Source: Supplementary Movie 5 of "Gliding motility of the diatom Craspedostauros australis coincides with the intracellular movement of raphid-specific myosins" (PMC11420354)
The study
Raphid diatoms glide on surfaces using a slit in their silica cell wall, the raphe. The authors tag actin and four myosins found only in raphid diatoms (CaMyo51A-D) with GFP, and film them in living cells to test whether they could have a role in gliding.

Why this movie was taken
It is one of a set with one gliding cell per myosin; this cell expresses CaMyo51C-GFP and was chosen during a period of gliding. Imaging is dual-colour TIRF, which shows only what lies close to the coverslip. Upper panel: composite in the fixed camera view, with CaMyo51C-GFP in green and chloroplast autofluorescence in magenta (two chloroplasts, tracked to follow the cell). Lower panel: GFP channel only, in grey, registered (shifted and rotated) to remove the cell's own movement; the tilted image edges and black areas come from this. One frame every 0.1 s, clock 0 to 25 s. Scale bar 5 µm.

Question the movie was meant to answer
Does the CaMyo51C-GFP signal move within a gliding cell, and if so, how does its movement compare with that of the cell?

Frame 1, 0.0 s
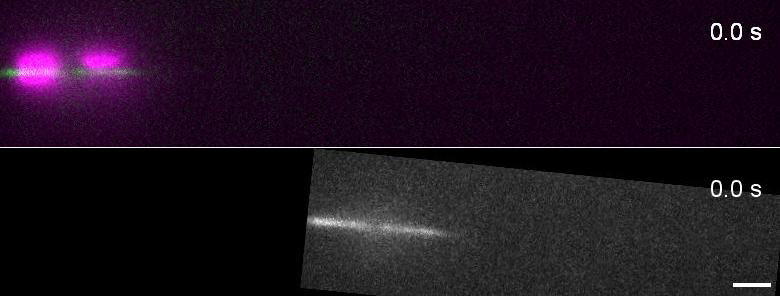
A raphid diatom glides without flagella or any change of shape, since its rigid silica wall touches the surface along the raphe. In other work on raphid diatoms, two actin bundles run just beneath this slit. The long-standing model has myosins walking along them and pulling, through the plasma membrane, on adhesive mucilage strands that pass out through the raphe. If the strands stick to the surface, force on them toward one end would push the cell toward the other. The movie tests whether CaMyo51C is a candidate motor by asking whether it travels within the cell, and in which direction relative to gliding.

At this moment CaMyo51C-GFP is concentrated in a narrow, nearly straight line along the cell's long axis, close to the coverslip. That is where a raphe-associated motor should sit, although neither actin nor the raphe is labelled here. The line is uneven, with a weaker stretch between the two chloroplasts, probably near the cell centre where the raphe is interrupted, and it fades toward the visible apex. The other end of the cell lies outside the field, so part of the myosin population is unseen. One frame cannot show whether the cell or its myosin is moving; the brighter patches are features to follow.

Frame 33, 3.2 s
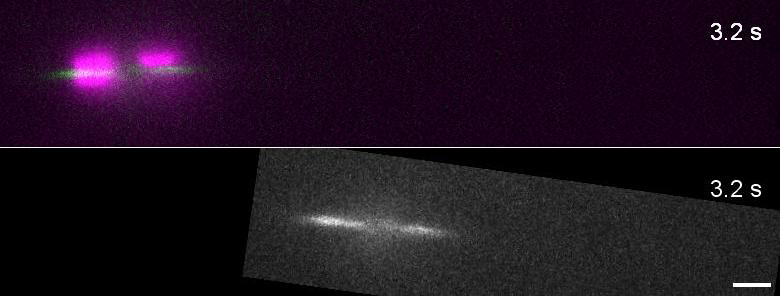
The cell is gliding with its visible apex leading, and CaMyo51C gives a first hint of travelling the other way. Both chloroplasts advance together by about 7.4 µm in 3.2 s, or roughly 2.3 µm/s, slowing briefly to near 1 µm/s at 2.4 s. The trailing end has now entered the field, so CaMyo51C can be seen as two line segments, one in each half of the cell, with a weak stretch between the chloroplasts. This fits the two raphe branches separated by a central nodule known in this species (PMC13056149), though the raphe is still unlabelled.

From about 1.1 to 2.1 s the whole line dims and broadens, then sharpens by 2.7 s. Such a change along the line is more likely the cell lifting slightly from the coverslip, or a focus shift, than myosin leaving the raphe region.

As the line recovers, a bright CaMyo51C patch appears near the leading apex. Between 2.0 and 3.0 s it moves about 3 µm rearward along the leading half, while the cell advances only about 2 µm. The patch therefore does not simply travel with the cell, nor is it held fixed to the surface. Because it coincides with the line sharpening, a wall settling onto the coverslip from the apex inward could look alike.

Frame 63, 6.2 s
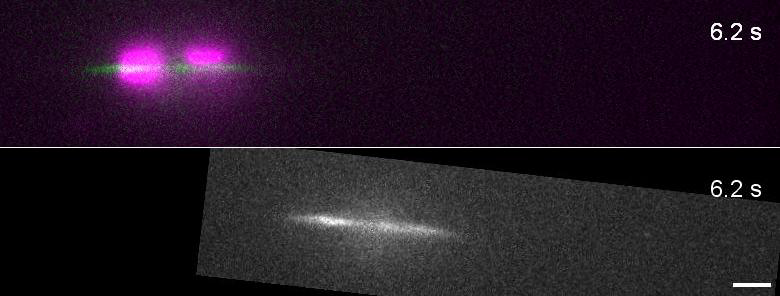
CaMyo51C now moves rearward through the leading half as the cell glides forward at an uneven pace. The cell advances about 6 µm in 3 s. It slows to roughly 1 µm/s between 3.7 and 4.7 s, then speeds up to more than 3 µm/s, with a slight pivot of its axis. One plausible cause of the uneven pace is adhesive strands that resist and then release or re-engage, but the strands are not visible here.

From about 5.0 to 6.2 s a bright CaMyo51C patch passes from beneath the leading chloroplast to the cell centre. It covers nearly 3 µm within the cell at 2.5 to 3 µm/s, close to the gliding speed, so it stays almost in place relative to the surface. This is what the model predicts for myosin pulling on anchored strands, and it explains why the usually weak central stretch brightens at 5.7 to 6.2 s. The signal in the trailing half shows only a slower, less distinct shift.

The chloroplasts dim around 4.2 to 4.7 s and recover by 5.7 s, while the CaMyo51C line itself changes little. The cell-free background dims and recovers at the same time, so this is a change of illumination or focus and not the cell lifting or myosin leaving.

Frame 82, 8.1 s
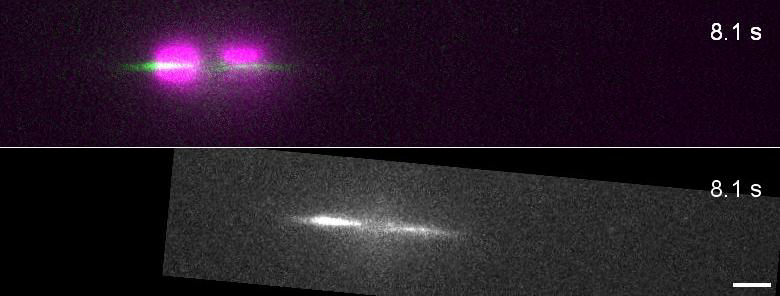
CaMyo51C moves rearward in both halves of the gliding cell. The cell advances about 4.7 µm in 1.9 s (roughly 2.5 µm/s), slowing only briefly near 7 s. The patch that had reached the cell centre fades there, and from 6.6 s the inner end of the trailing segment brightens, as if the same population had continued across. The centre is dim and out of focus, so their identity is not proven. This new signal then drifts rearward at about 1.5 µm/s as CaMyo51C builds up beneath and just behind the trailing chloroplast.

In the leading half, a brighter patch stands out at 7.2 s and by 8.1 s has moved about 3 µm rearward, closer to the cell centre. It stays almost in place relative to the surface as the cell moves past. This is what the model predicts if myosin pulls rearward on strands stuck to the surface, but the patch is diffuse and no strands are visible.

The opposite changes at the centre and in the trailing half argue against uniform dimming or focus drift. Slight tilting, or uneven illumination fixed in the field, could still contribute. Rearward transport is the simplest reading, and it appears slower in the trailing half than in the leading one.

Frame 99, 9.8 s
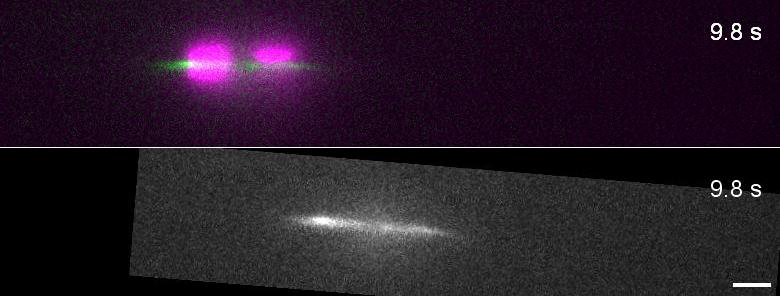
CaMyo51C shifts rearward within the cell as gliding continues forward, which strengthens the earlier sign of transport opposite to the cell's movement. The cell advances about 4.2 µm in 1.7 s, at nearly 2 µm/s until 9.2 s, then at close to 4 µm/s.

The trailing accumulation first lies beneath much of the trailing chloroplast. Its front edge then recedes by roughly 3 µm, leaving the brightest CaMyo51C at that chloroplast's rear margin. In the leading half, a fainter patch also drifts toward the cell centre between 8.4 and 9.0 s before it spreads out. A change in contact could dim part of the line, but would not easily shift both patches rearward.

The trailing patch also shrinks and dims, probably as myosin disperses toward the apex or leaves the TIRF zone. Its peak shifts at only about 1 µm/s, slower than the cell, so this population need not be fixed relative to the surface. Rearward motor activity could drive gliding, but cargo-like transport on actin would look similar.

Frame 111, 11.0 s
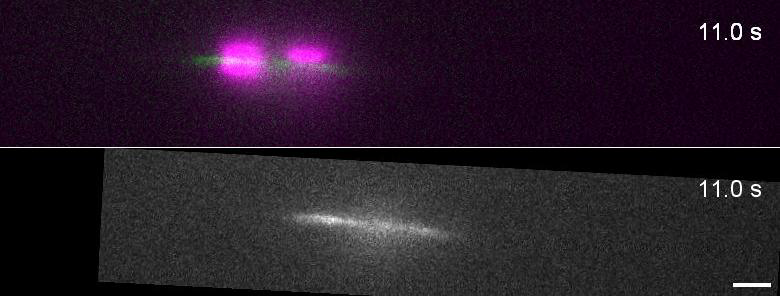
The cell glides fast and steadily while its CaMyo51C spreads out more evenly, with no clear rearward run this time. Both chloroplasts advance about 4.3 µm in 1.2 s (roughly 3.6 µm/s) without a pause, and the cell axis pivots by about 2°.

The CaMyo51C accumulation behind the trailing chloroplast keeps nearly the same position within the cell but loses its sharp peak, so it is carried forward at gliding speed. The trailing half dims by about a third and the leading half by about a fifth, while the chloroplasts dim by only a few per cent, which argues against a focus or illumination change alone. Myosin may leave the TIRF zone or spread along the line, but a small lift of the cell, greatest at the trailing end, would dim both halves in this way.

Fast gliding therefore does not require a visibly moving patch. This does not rule out CaMyo51C as a motor: molecules moving in an even stream would give no contrast to follow, and other myosins may supply force. The case for rearward transport still rests on the earlier shifts.

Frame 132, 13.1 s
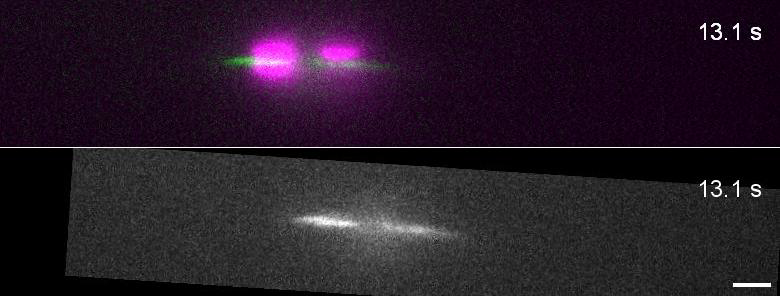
The cell slows while CaMyo51C moves rearward in its leading half, giving another case of transport opposite to gliding. It advances about 4.3 µm in 2.1 s, starting near 4 µm/s but dropping to about 1 to 1.5 µm/s after 12.0 s.

At 11.7 s, a CaMyo51C patch lies toward the front of the leading chloroplast. It then moves beneath that chloroplast, and by 13.1 s its rear edge nears the cell centre. The patch shifts about 4 µm within the cell in 1.2 s while the cell advances only about 2 µm. CaMyo51C therefore outruns the slowing cell. Motors could be slipping past anchored strands, or dragging strands that are not stuck, so that their movement is only partly converted into gliding.

The trailing half brightens by about a third from 11.1 to 12.0 s and develops a sharp front edge near the centre, while the centre itself dims by a similar share. That is compatible with myosin passing from the centre into the trailing half, although recruitment into the TIRF zone, or that end settling closer, would look similar. Brighter CaMyo51C accompanies slower gliding here, so signal intensity alone does not report propulsive force.

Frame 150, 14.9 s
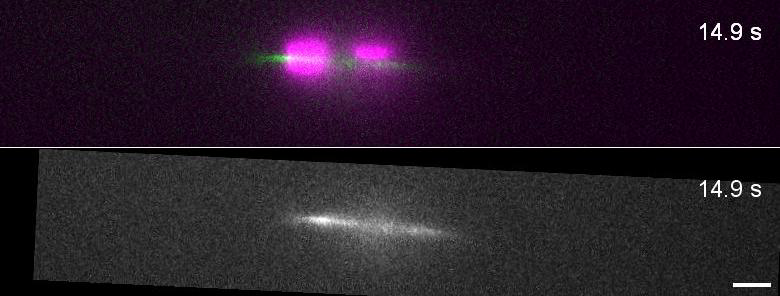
The cell glides fairly steadily again, and CaMyo51C drifts rearward in both halves at close to gliding speed. Both chloroplasts advance about 4.3 µm in 1.8 s, roughly 2.4 µm/s, a little faster at first.

In the leading half, the bright patch beneath the chloroplast continues toward the cell centre, and the stretch it leaves behind dims from front to rear after 13.4 s. The drift is about 2.5 µm/s within the cell, so the signal stays almost in place relative to the surface. By about 14 s the brightness has reached the inner end of the leading half. A diffuse glow just behind the leading chloroplast keeps its place in the cell throughout; it is probably out-of-focus cytoplasm and hides what happens to the patch there.

The trailing CaMyo51C segment loses its sharp front edge. Fainter contrast along it moves rearward at about 2 µm/s, but its brightest part merely narrows toward the rear margin of the trailing chloroplast, its edge retreating only a little over 1 µm. The accumulation as a whole is therefore carried forward. It could be slipping, or it could be a fixed place in the cell where signal is always strongest while myosin streams through.

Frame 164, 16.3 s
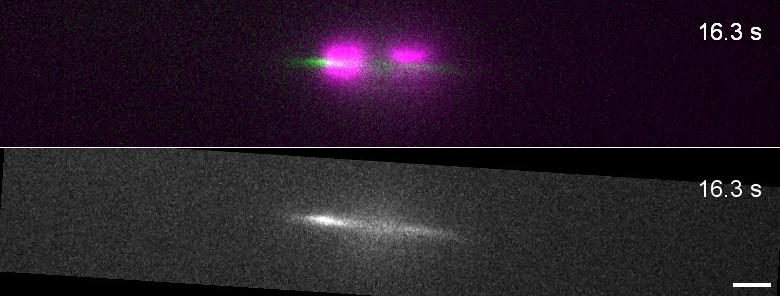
CaMyo51C sweeps rearward along the trailing half while the cell glides fast. The cell advances about 4.8 µm in 1.4 s, at 4 to 5 µm/s until 15.4 s and then closer to 3 µm/s.

The accumulation behind the trailing chloroplast first dims. At 15.2 to 15.4 s fainter CaMyo51C appears at the inner end of the trailing half, so the segment seems to stretch forward beneath the chloroplast. This signal then travels rearward, and between 15.6 and 16.3 s the front edge recedes by about 1.6 µm as the signal condenses at the chloroplast's rear margin. The sweep runs at about 4 µm/s within the cell, against a mean gliding speed of 3.5 µm/s, so it is nearly fixed to the surface, as expected if myosin pulls on anchored strands. The new signal probably entered from the centre, where leading-half CaMyo51C had collected, although a crossing is not resolved.

The chloroplasts dim only slightly, making a focus change less likely, but slight tilting remains possible. In the leading half, a faint CaMyo51C patch drifts rearward by about 1.5 µm from 15.3 s and is lost by 16.3 s. The diffuse central signal travels with the cell, as out-of-focus cytoplasm would.

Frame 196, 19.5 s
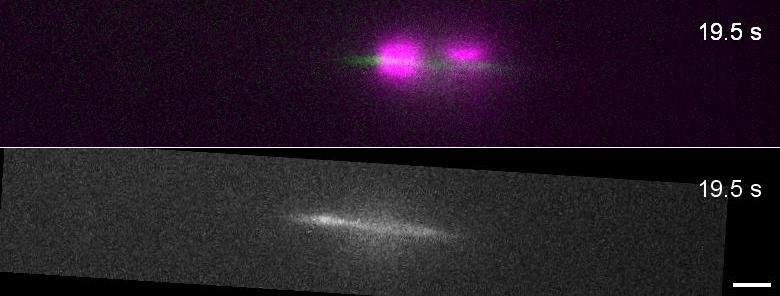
CaMyo51C makes a clear rearward run through the leading half as the cell glides forward, while the trailing accumulation holds its place and then fades. Both chloroplasts advance about 7.3 µm in 3.2 s (roughly 2.3 µm/s), slowing to about 1 µm/s near 18 s and then reaching about 3 µm/s.

From 17.2 to 18.6 s a CaMyo51C patch moves from beneath the leading chloroplast nearly to the cell centre, about 3.4 µm within the cell while the cell advances 2.7 µm. It even keeps moving rearward as the cell slows near 18 s. After it reaches the centre, the inner end of the trailing half brightens by 19.2 s, as though the patch had passed on.

The brightest CaMyo51C stays at the rear margin of the trailing chloroplast, so this signal is carried forward at gliding speed. It may mark a place where arriving and departing molecules balance, or where the raphe lies closest to the coverslip. After 18.4 s it dims by about a fifth without shifting, while the leading half and chloroplasts dim less, so bleaching or a focus change alone is unlikely. As around 11 and 15 s, it weakens as the cell glides faster. Myosin could be leaving the TIRF zone, but a slight lift of the trailing end could lower both its signal and its drag.

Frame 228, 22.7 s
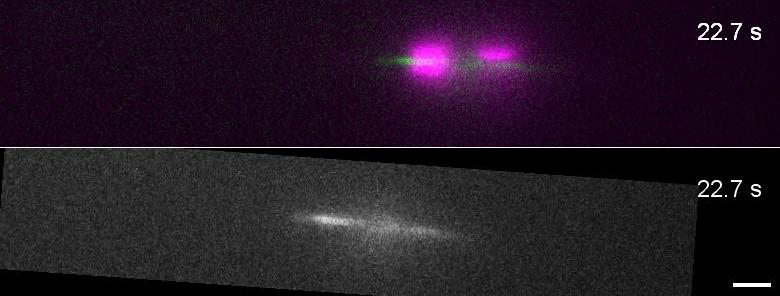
CaMyo51C sweeps rearward through the leading half much faster than the cell advances, before the cell nearly stops. Both chloroplasts advance about 4.1 µm in 3.2 s. Their speed drops to about 1 µm/s by 20.7 s, recovers to nearly 2 µm/s, then falls almost to zero between 22.2 and 22.7 s. Adhesion or opposing forces along the raphe probably balance propulsion briefly.

From about 20.7 to 21.6 s a faint but distinct CaMyo51C patch runs from the front of the leading chloroplast to just behind it, about 4 µm within the cell, while the cell advances only about 1.4 µm. The patch therefore moves rearward over the surface as well as within the cell, which a stationary pattern of illumination could not imitate. These motors are not simply held by anchored strands; they may be slipping or pulling strands with little grip, which would suit slow gliding.

In the trailing half, the signal at the inner end drifts rearward more slowly and the front edge retreats by over 1 µm. The peak near the chloroplast's rear margin brightens modestly by 22.5 s, beginning before the near-stop. The chloroplasts stay similarly bright, favouring myosin arriving from farther forward or being recruited into the TIRF zone, although that end may have settled closer.

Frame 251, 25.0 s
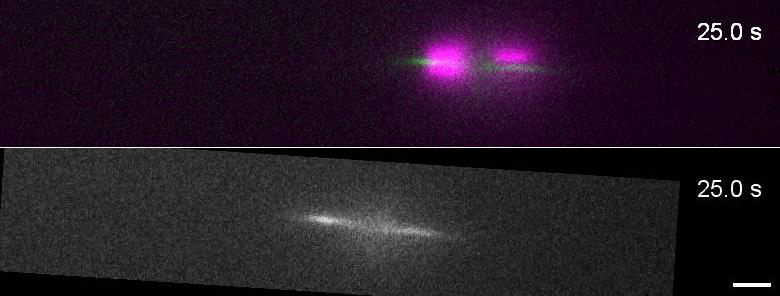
The cell creeps forward and then resumes faster gliding, while CaMyo51C builds up in its leading half and then shifts rearward. Both chloroplasts advance only about 1 µm by 24.6 s (roughly 0.5 µm/s), then another 1 µm in the last 0.4 s, as propulsion probably overcomes adhesion again.

From 23.5 s CaMyo51C brightens ahead of and beneath the leading chloroplast, forming a sharper line, while that chloroplast changes little. Myosin was probably recruited into the TIRF zone, although closer contact is possible. The brightest part stays near the front of that chloroplast from 23.8 to 24.6 s, while the cell barely moves, and by 25.0 s lies about 3 µm farther rearward, beneath it. The shift begins as gliding speeds up and exceeds the cell's advance, but the signal is faint and the interval short. The trailing peak slips rearward by under 1 µm and dims.

Overall, CaMyo51C does move within the cell, repeatedly and opposite to gliding. Patches pass through the leading half at about 2.5 to 4.5 µm/s and reappear, more slowly, in the trailing half, while the brightest trailing spot stays put. They come close to gliding speed when the cell moves steadily and exceed it when the cell is slow. This fits motors pulling rearward on strands that sometimes grip and sometimes slip, but does not show that CaMyo51C generates the force.

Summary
This raphid diatom glides inside a rigid wall, so force must reach the surface through the raphe. In the long-standing model, myosins on actin beneath the slit pull adhesive strands rearward, and the cell moves forward. CaMyo51C lies in a narrow line along the cell axis, probably beneath the raphe, with a usually weaker stretch between the chloroplasts, where this species has a central nodule between two raphe branches (PMC13056149).

The cell advances about 54 µm in 25 s, averaging 2.2 µm/s and never reversing. Its speed is uneven: 4 to 5 µm/s around 15 s, almost zero near 22.5 s, then recovering by 25.0 s. The CaMyo51C line dims and broadens at 1.1–2.1 s, probably through changing contact or focus; a second dimming at 4.2–4.7 s also affects cell-free background, so it comes from illumination or focus. On top of this, patches travel rearward through the leading half again and again (near 2–3, 5–6, 7–8, 8.4–9, 12–13, 17–18.6 and 20.7–21.6 s), and fainter contrast continues rearward in the trailing half. From 9.8 to 11.0 s, during fast gliding, no moving patch is seen.

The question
Largely answered. CaMyo51C signal does move within the gliding cell, repeatedly and opposite to gliding. In the leading half it runs at about 2.5 to 4.5 µm/s; in the trailing half usually at 1.5 to 2.5 µm/s, with one sweep near 4 µm/s at 15–16 s. During steady gliding these speeds are close to the cell's, so patches stay nearly fixed to the surface. When the cell is slow they can outrun it: about 4 µm within the cell at 20.7–21.6 s while it advanced 1.4 µm.

Contrast fixed to the surface could also come from uneven illumination or contact. A gliding GFP-actin cell from the same study shows such contrast at about half the relative strength, so part of the match to gliding speed may be optical. Patches that outrun the cell cannot be. In a companion CaMyo51C cell, signal in the trailing half moves toward the centre at about 2 µm/s while that cell is nearly still, so real transport exists. Direction is well supported, speed matching is approximate, and force generation by CaMyo51C is untested.

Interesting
1. The brightest trailing CaMyo51C stays within about 1 µm of the same place, near the rear margin of the trailing chloroplast, throughout the movie, and a weaker maximum sits about as far from the centre in the leading half. Moving patches pass through while these spots remain. They may mark where each raphe branch lies closest to the surface, since a cell lying flat touches with the central half of each branch (PMC13056149); a pile-up of myosin is the alternative. The constancy is clear, the cause uncertain. A uniform membrane marker and cells that reverse would separate these: a pile-up should switch ends.

2. Bright bands leave the leading half and reappear in the trailing half at the delay expected from gliding (6–7, 18.6–19.5 s). Myosin may pass from one raphe branch's track to the other, or two pools may be modulated by the same patch of surface or light. Confidence is moderate, as the centre is out of focus. Bleaching one half and following recovery would test exchange.

3. The trailing signal tends to weaken as the cell speeds up (11, 15, 19 s) and to strengthen as it slows (12, 22.5 s), and CaMyo51C outruns the cell when gliding is slow. Strands may slip or grip, or the trailing end may lift at speed. The tendency is measurable, its cause a guess. Traction force microscopy with labelled mucilage, interference reflection imaging of contact, and CaMyo51C knockdown could test this.

